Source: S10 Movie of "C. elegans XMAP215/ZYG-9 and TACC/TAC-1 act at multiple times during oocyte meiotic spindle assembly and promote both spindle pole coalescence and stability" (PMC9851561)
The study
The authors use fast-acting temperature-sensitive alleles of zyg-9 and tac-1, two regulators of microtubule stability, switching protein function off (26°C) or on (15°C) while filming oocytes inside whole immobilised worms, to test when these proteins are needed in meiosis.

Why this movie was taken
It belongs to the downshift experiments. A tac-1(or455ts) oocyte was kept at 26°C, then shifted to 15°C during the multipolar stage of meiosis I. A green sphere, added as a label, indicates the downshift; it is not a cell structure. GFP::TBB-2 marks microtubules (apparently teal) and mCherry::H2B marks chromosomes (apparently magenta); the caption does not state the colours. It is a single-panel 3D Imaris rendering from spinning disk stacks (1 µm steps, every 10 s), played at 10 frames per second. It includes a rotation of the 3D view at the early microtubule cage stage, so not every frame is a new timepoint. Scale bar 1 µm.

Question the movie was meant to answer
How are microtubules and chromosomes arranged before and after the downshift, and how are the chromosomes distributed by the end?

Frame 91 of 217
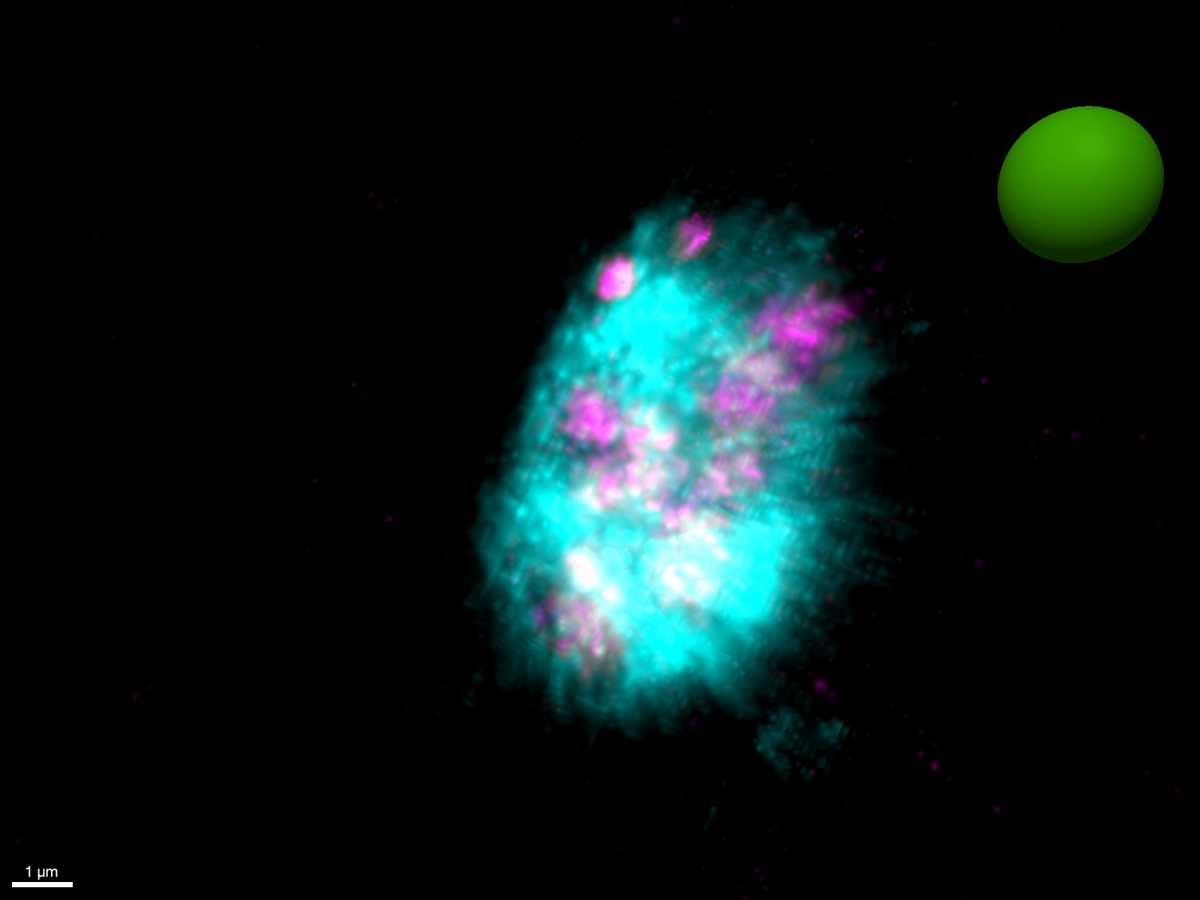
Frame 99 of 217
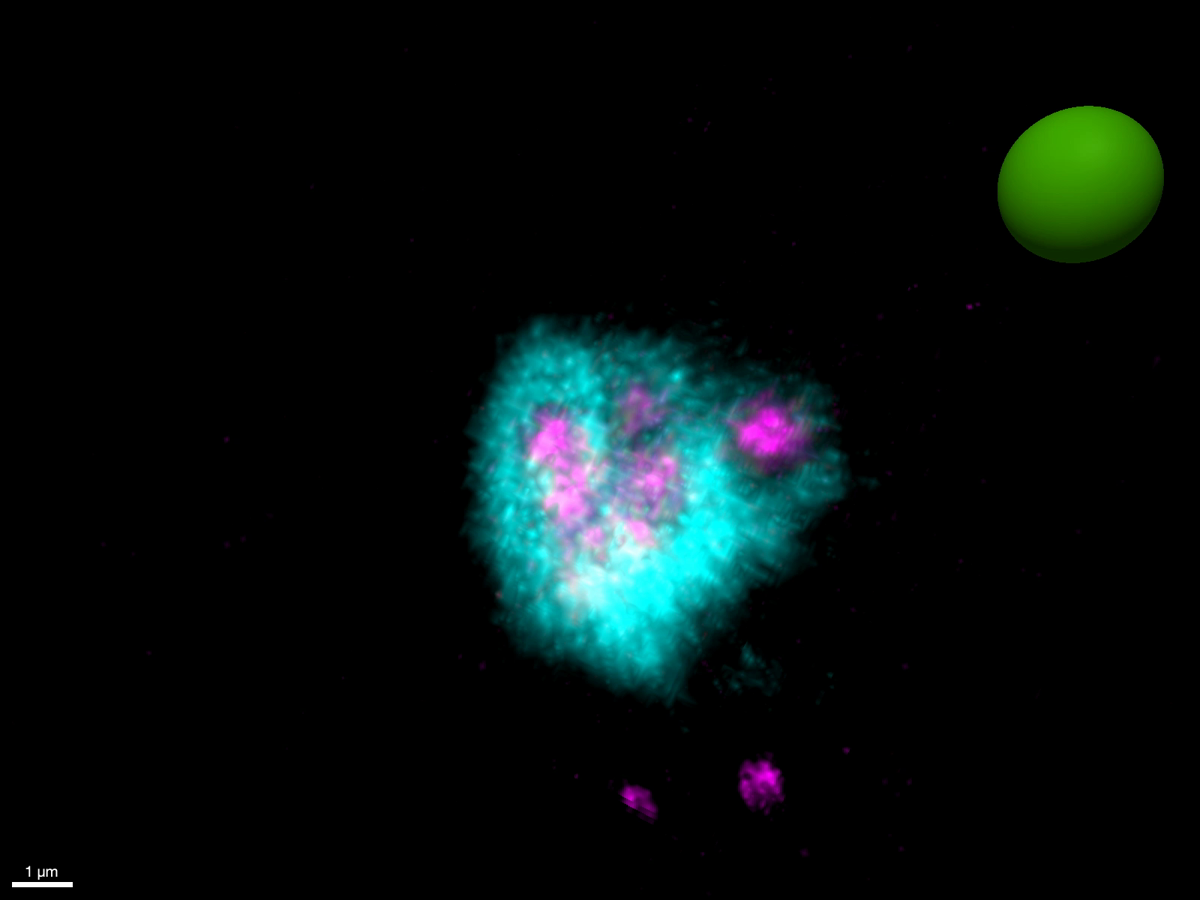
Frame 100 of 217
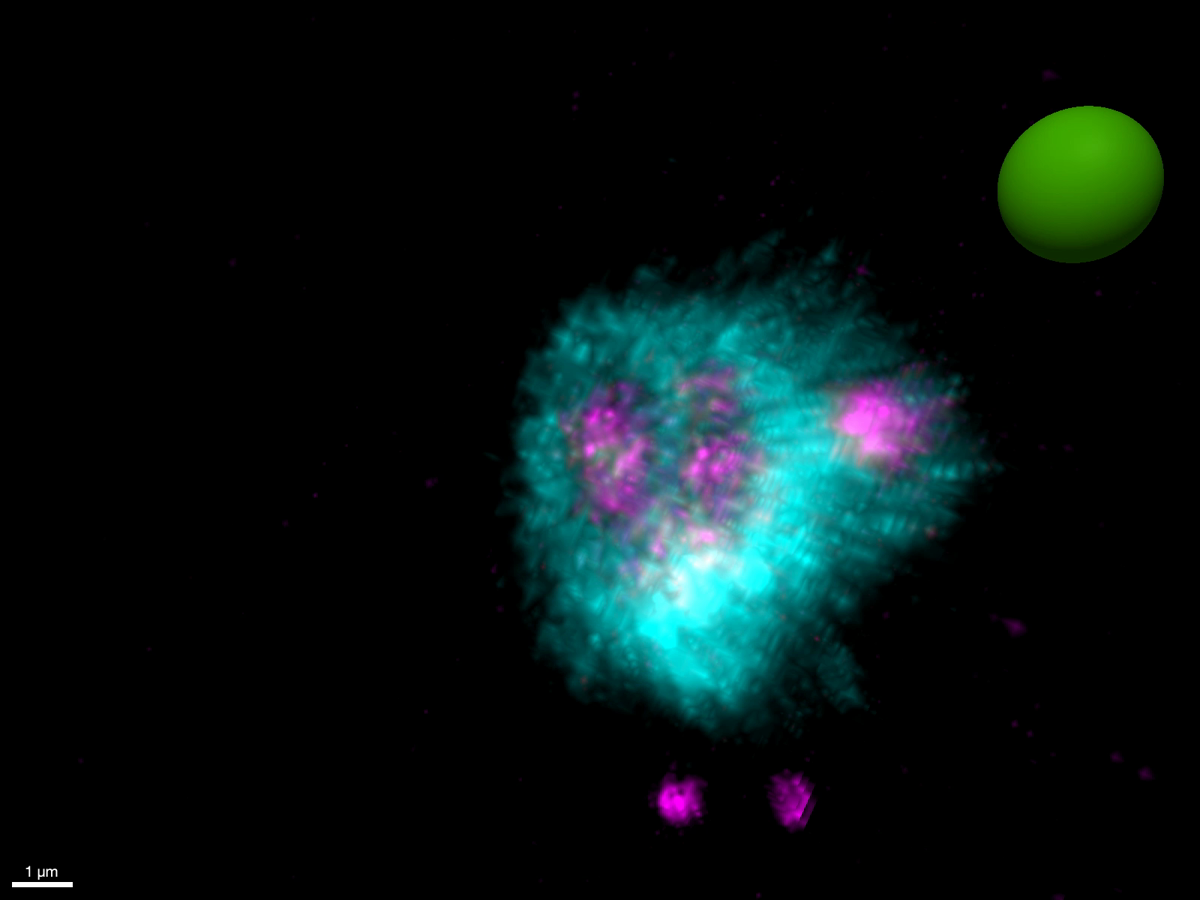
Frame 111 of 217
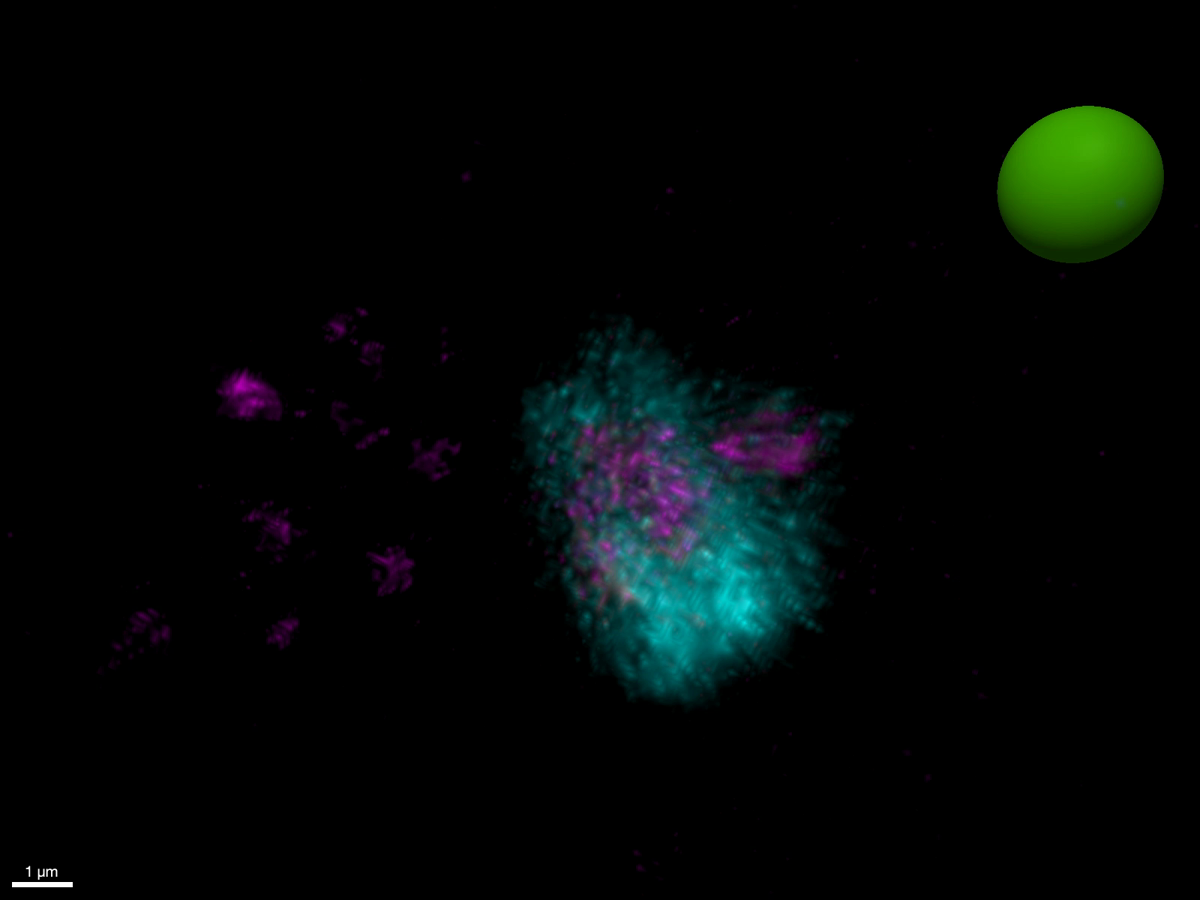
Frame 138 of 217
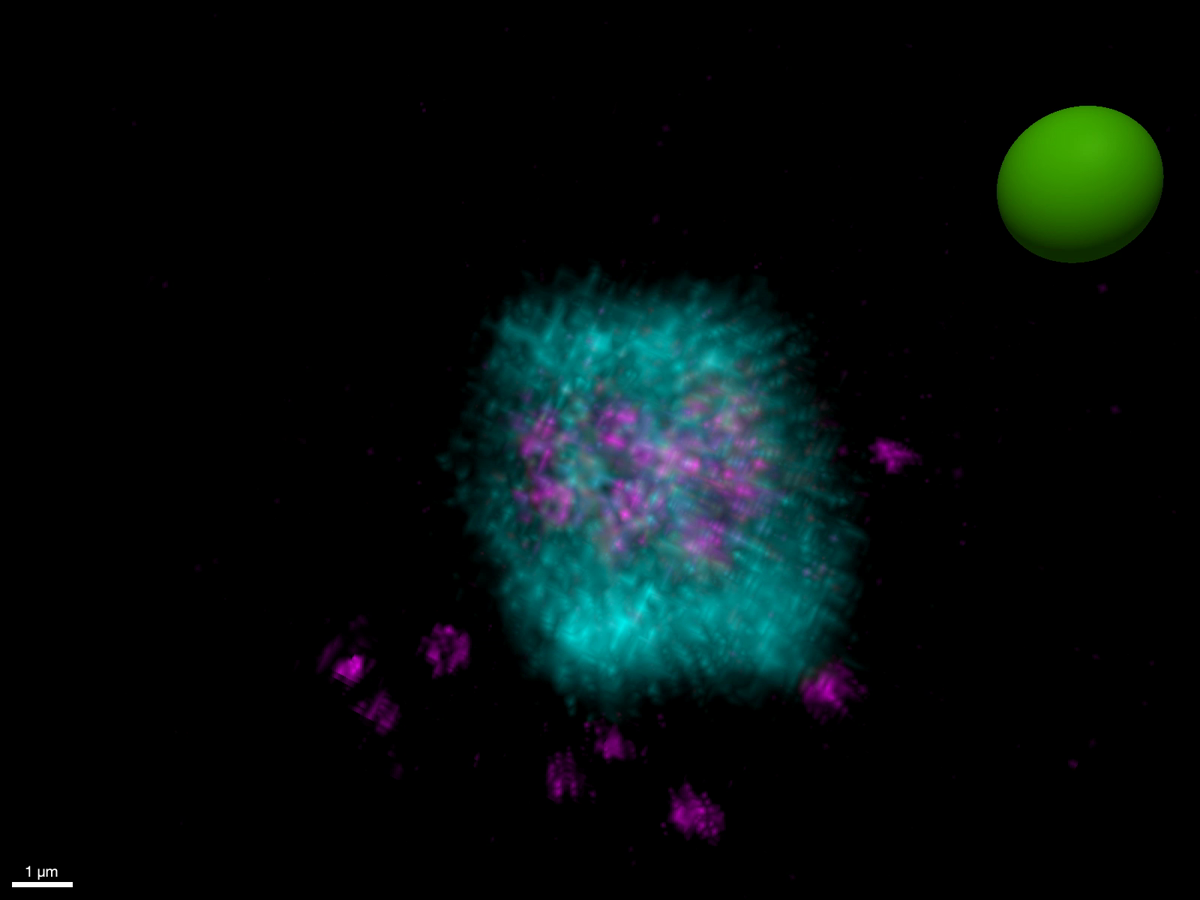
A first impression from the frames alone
A hidden two-sided axis may form minutes before the spindle looks bipolar, with the flank bivalent displaced sideways in the equatorial plane. Seen: by frames 118-124 the bivalents, including the flank one, form a diagonal row between a dim tubulin region and a dense one. The flank bivalent is at the end of this row, not toward either microtubule end. The row then shortens into the band at 136-138. The layout at 99-100 may already be similar, with the flank bivalent level with the others. Inference: the two-sided order may appear 2-5.5 min after the marked downshift, and late congression may be mainly sideways gathering within the equator, not poleward-to-equator movement. This revises the notes, which date the first bipolar layout to about halfway through 111-138 and treat the flank bivalent as occupying an unmerged arm.

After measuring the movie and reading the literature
Spindle becomes two-sided before its chromosomes gather
In this one rescued worm egg cell the microtubules take up a two-sided layout a little over three minutes after cooling, before the chromosomes are neatly gathered, and one outlying chromosome pair then moves in mostly sideways; an untreated control also sets its axis before its chromosomes line up, so the order looks ordinary.

The tests that would decide this, 3D tracking and a pole marker in this oocyte, cannot be run from a rendered movie. What follows is one oocyte in one projection, with a similar sequence in one of two sister movies.

The first reader proposed that a two-sided axis exists minutes before the spindle looks bipolar, perhaps by frames 99-100, and that late congression is mainly sideways.

The clock is fixed by Fig 2G, which shows this oocyte and fits one frame per 10 s. The camera does not turn after frame 86.

At frames 96-99 there are three tubulin lobes. The outlying bivalent is near the third, where the outline bulges. This speaks against 99-100 and fits the older note of an unmerged arm. From 104-106, 3.2-3.5 min after downshift, an axis fitted to tubulin alone holds at 119 +/- 4 degrees. The outlier is then mostly across it, 13 px along and 165 across at frame 106, with about half the tubulin of its sides. Some measures are less kind: from the tubulin centroid it is 61-76 degrees off axis until 124 and not 90, the outline has no notch at 108-112, and a circular mask leaves only weak elongation. Near-equatorial is the most that can be said.

For the outlier, late motion in this view is mostly sideways. For the whole set it is not: between 104 and 118 spread along the axis falls 0.32 to 0.21 of spindle radius while across spread hardly changes, 0.39 to 0.37.

S9 shows a bivalent pair at a lobe and later between two lobes. S11 is undecidable. S18 is already two-poled at downshift. In control S16 one bivalent stays near a pole. Unshifted control S1 sets its axis before alignment and flattens along it, 0.62 to 0.23 in six frames, with no sideways gathering before shortening. So axis-before-alignment is ordinary, and sideways gathering is not general.

The paper reports rescue, and Fig 2G skips frames 102-135. S7F shows two broad pole regions before aligned plates, and S2D times bipolarity and alignment as one event. Worm 4D tracking already measured equator distance and lateral compaction (PMC10329006). What remains is a stranded outlier by a lost lobe, seen in two oocytes, with cause and mechanism untested and spindle rotation at 99-104 the main rival.

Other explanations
1. Whole-spindle rotation or roll at 99-104 brings an existing axis into view (18%): for, abrupt frame changes at 99-101, size jumps, and spindle turning is plain in S1; against, three separate lobes before and the S9 repeat. Not excluded.
2. A third pole persists in depth until ~130 (9%): for, one projection, outlier off the exact equator; against, stable axis and low tubulin at the flank.
3. Optical stretch makes the row (under 3%): outside nuclei stretch at 156-14 deg through 180 with weak consistency, mostly not the row's 30-45 deg.
4. Reader's strong form, two-sided at 99-100 and congression mainly sideways (under 5%): lobe counts and along-axis flattening speak against it.

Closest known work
Nearest: PMC10329006 (opened by passages). 4D tracking of bivalents and poles in C. elegans oocytes. Same: distance to equator and to long axis measured; chromosomes held near the centre reach the plate progressively, with lateral compaction not coupled to bipolarity. Different: no tac-1 rescue, and earlier prometaphase not analysed for lack of a clear axis. Left as new: only one rescue oocyte (plus S9) in which an outlier sits at a lobe that disappears.
PMC12457643 (opened by passages): cites mouse prometaphase belt, chromosomes at the rim of the future equator before elongation; other species.
PMC7328010 (opened by passages): worm pole foci coalesce as chromosomes congress; passages read give no decomposition.
PMC4481507 (opened by passages): congression along lateral bundles with KLP-19, the pole-to-equator part.
PMC9757581 (search listing only): ZYG-9 or TAC-1 loss from formed spindles.

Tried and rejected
H2B row as axis (circular) replaced by tubulin-only axis. Frames 97-102 too round to give an axis. Circular mask gives weak elongation, strict threshold fails at 110. Texture orientation too incoherent. Along/across in S9 and S11 only indicative, axis elongation near 1.2. S1 was run as a visible positive case: the measure finds its elongated spindle and its alignment, but S1 turns and its tubulin display is saturated, so no absolute timing is compared.

